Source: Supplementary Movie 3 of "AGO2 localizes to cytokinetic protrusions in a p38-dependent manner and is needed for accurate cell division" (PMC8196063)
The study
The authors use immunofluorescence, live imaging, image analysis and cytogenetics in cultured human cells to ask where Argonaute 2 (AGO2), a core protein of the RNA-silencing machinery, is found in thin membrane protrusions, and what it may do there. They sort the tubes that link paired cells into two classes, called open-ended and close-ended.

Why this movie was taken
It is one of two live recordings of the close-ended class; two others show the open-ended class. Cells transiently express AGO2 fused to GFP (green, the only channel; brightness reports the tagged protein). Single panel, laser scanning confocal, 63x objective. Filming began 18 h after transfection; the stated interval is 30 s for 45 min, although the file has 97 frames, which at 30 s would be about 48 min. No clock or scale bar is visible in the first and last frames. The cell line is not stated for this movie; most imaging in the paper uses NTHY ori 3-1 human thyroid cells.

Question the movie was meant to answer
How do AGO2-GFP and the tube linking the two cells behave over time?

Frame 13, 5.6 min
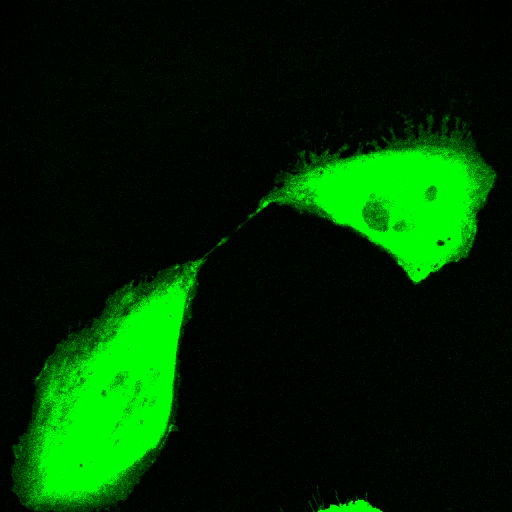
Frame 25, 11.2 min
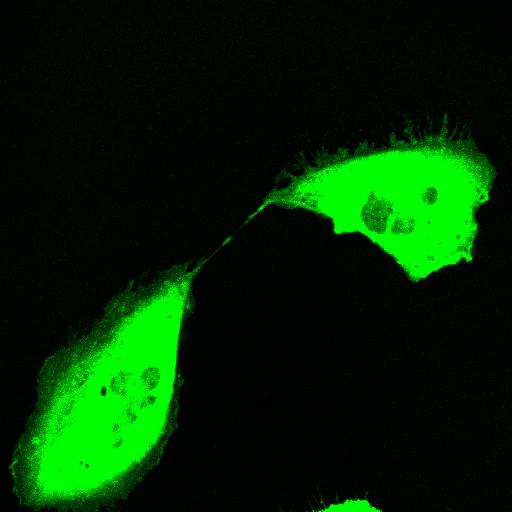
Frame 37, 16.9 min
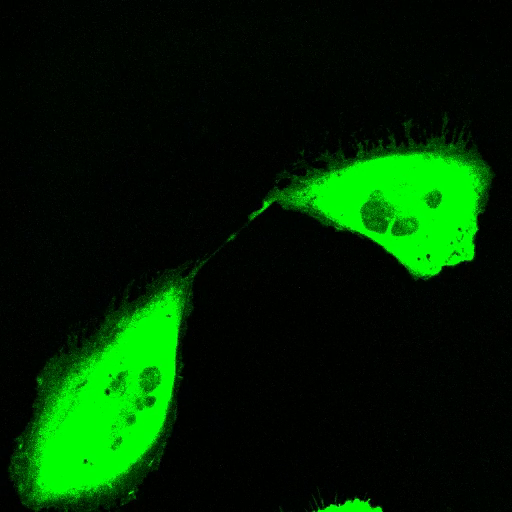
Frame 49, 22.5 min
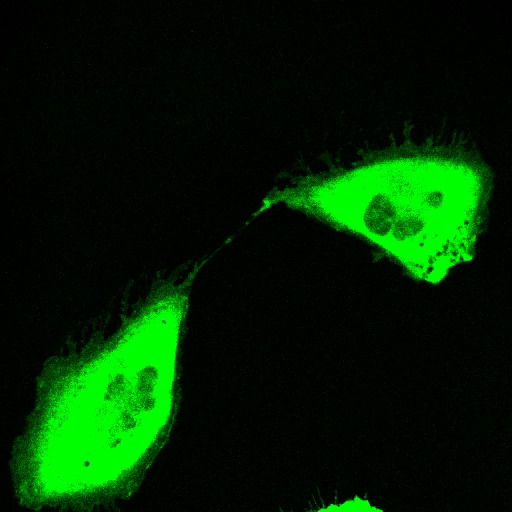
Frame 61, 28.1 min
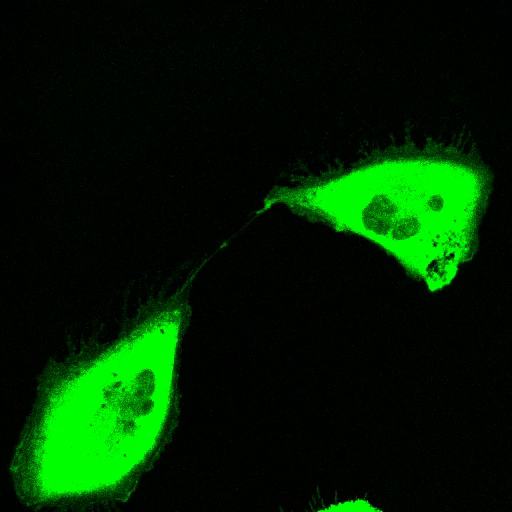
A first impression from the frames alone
AGO2-GFP spots run one way, always into the upper cell, even while the bridge remodels. Per the notes, small AGO2-GFP spots move along the upper arm at 5.6-11.2, 22.0-23.0 and 36.1-37.0 min, always toward the upper cell, each covering about a fifth to a quarter of the arm per minute. The last one runs opposite to the drift of the swelling, so movement of the whole bridge does not explain it. No spot is seen on the lower arm or coming out of the upper cell. Inference: AGO2 granules on microtubules, or membrane bulges filled with ordinary cytoplasm, are cleared into the cell that later loses the bridge. The background predicts AGO2 in the tube, but not one-way traffic within one arm.

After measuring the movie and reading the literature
Bright spots creep outward along a division bridge
In two of two filmed bridges between dividing human cells, all six slow bright spots of AGO2-GFP that could be followed moved outward from the central swelling into a daughter cell; this may be the already described outward travel of membrane bulges, but what the spots are was not tested.

The cause of this motion cannot be tested here: there is no GFP-only live bridge, no membrane or microtubule channel, and a frame only about every 28 seconds. The motion itself is real.

Two daughter cells are joined by a thin bridge with a central swelling. In kymographs along the tracked bridge, five of five tracks in the upper arm run to the upper cell, at frames 13-15, 18-19, 20-25, 46-49 and 78-80. They cover about a fifth to a third of the arm per minute. A two-way search scored 9.1 toward the cell and 2.3 away. Two of the five tracks pass the strict shuffled-frame threshold of 4.7 alone; the rest rest on the kymograph and images, and one lasts only two frames. The swelling drifted against the spots in two events and more slowly with them in three, so the bridge did not simply slide.

Silence of the lower arm is not established. Simulated spots would mostly have been found, but the exposure was half that of the upper arm, so no events had about an 8% chance at the upper arm's rate. A weak inward score there, 2.0 against a shuffled limit of 1.7, is unexplained. Motor-speed traffic would have been missed in both directions.

The other close-ended movie adds one event. A body moves into the lower cell, so the shared rule is outward from the swelling, in six of six events and two of two bridges. That event is weaker evidence: the swelling moved the same way at about half the speed, and the cell was retracting. Of the open-ended tubes, one shows slow one-way bead drift and the other nothing readable.

The spots are unresolved and no wider than the arm, which does not favour bulges over granules. Their rough speed, 0.04-0.07 micrometres per second, is well below the 0.54 reported for ALIX vesicles. Inward flow in the upper cone is a live alternative driver. I favour travelling bulges at about 55%. The first reader's one-way motion is right; transport of AGO2 granules, clearance and a special arm are not shown.

Fig. 1, the only figure naming the live data, shows no spot direction, and the text passages read give none for closed bridges. Outward-moving membrane waves are already described (PMC4901327). What is left as new is the measured direction and speed of AGO2-GFP spots: six events, two bridges.

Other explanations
1. AGO2 granules, or AGO2 on vesicles, on microtubules: about 20%. For: AGO2 lies along bridge microtubules and fragments with demecolcine in the paper; spots no wider than the arm. Against: slow, no reversal among 6 events. Faster motor traffic would cross an arm in one or two frames and is invisible in either direction.
2. Rearward actin or membrane flow from the cell margin carrying material along the arm: about 20%. For: features in the upper cone move toward the cell body at 1.5-2.5 px/frame. Against: arm spots are faster and discrete. Untested; could also drive the bulges.
3. Bridge drift or stretching: under 5% in the main movie, where drift is smaller than or opposite to the spots; a real contributor in Movie 4.
4. Noise or focus flicker: under 2% for the set, given ordered tracks and 9.1 against 2.3; B alone could be chance.

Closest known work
Nearest opened: PMC4901327, which mentions outward-moving membrane "waves" in the bridge, citing Byers & Abramson 1968 and Schiel 2011 and 2012. Same: outward direction in the pre-abscission bridge. Differs: waves are cited, not measured, and no AGO2. The cited originals were not opened. What is left as new: the direction and pixel speed of AGO2-GFP spots, six events in two bridges.
PMC10390626 (opened): ALIX vesicles enter, sometimes move both ways; faster; reviews two-way Rab11/Rab35 traffic in early bridges, mostly stationary in late ones.
PMC9730121 (opened): bridge mechanics; search words found no travelling bulges.
PMC8781846 (opened): nanoparticle endosomes; no matching result in passages read.
PMC8196063: source paper, opened.
PMC4365978: short record, no match. PMC2111417: not available.

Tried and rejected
Noise: frame shuffling, rejected for A and E individually. Bridge drift: rejected in the main movie, not in Movie 4. Missed lower-arm spots: simulated spots mostly found, but exposure too low to claim true absence, and one weak inward score remains unexplained. Spots draining the swelling: no clear step in its integrated signal. Outward flow in the lower cone: correlation peak at -4.5 to -5 px/frame is broad and the kymograph unclear, not used. Break side in Movie 4: measurement unreliable and, as it stands, unfavourable.

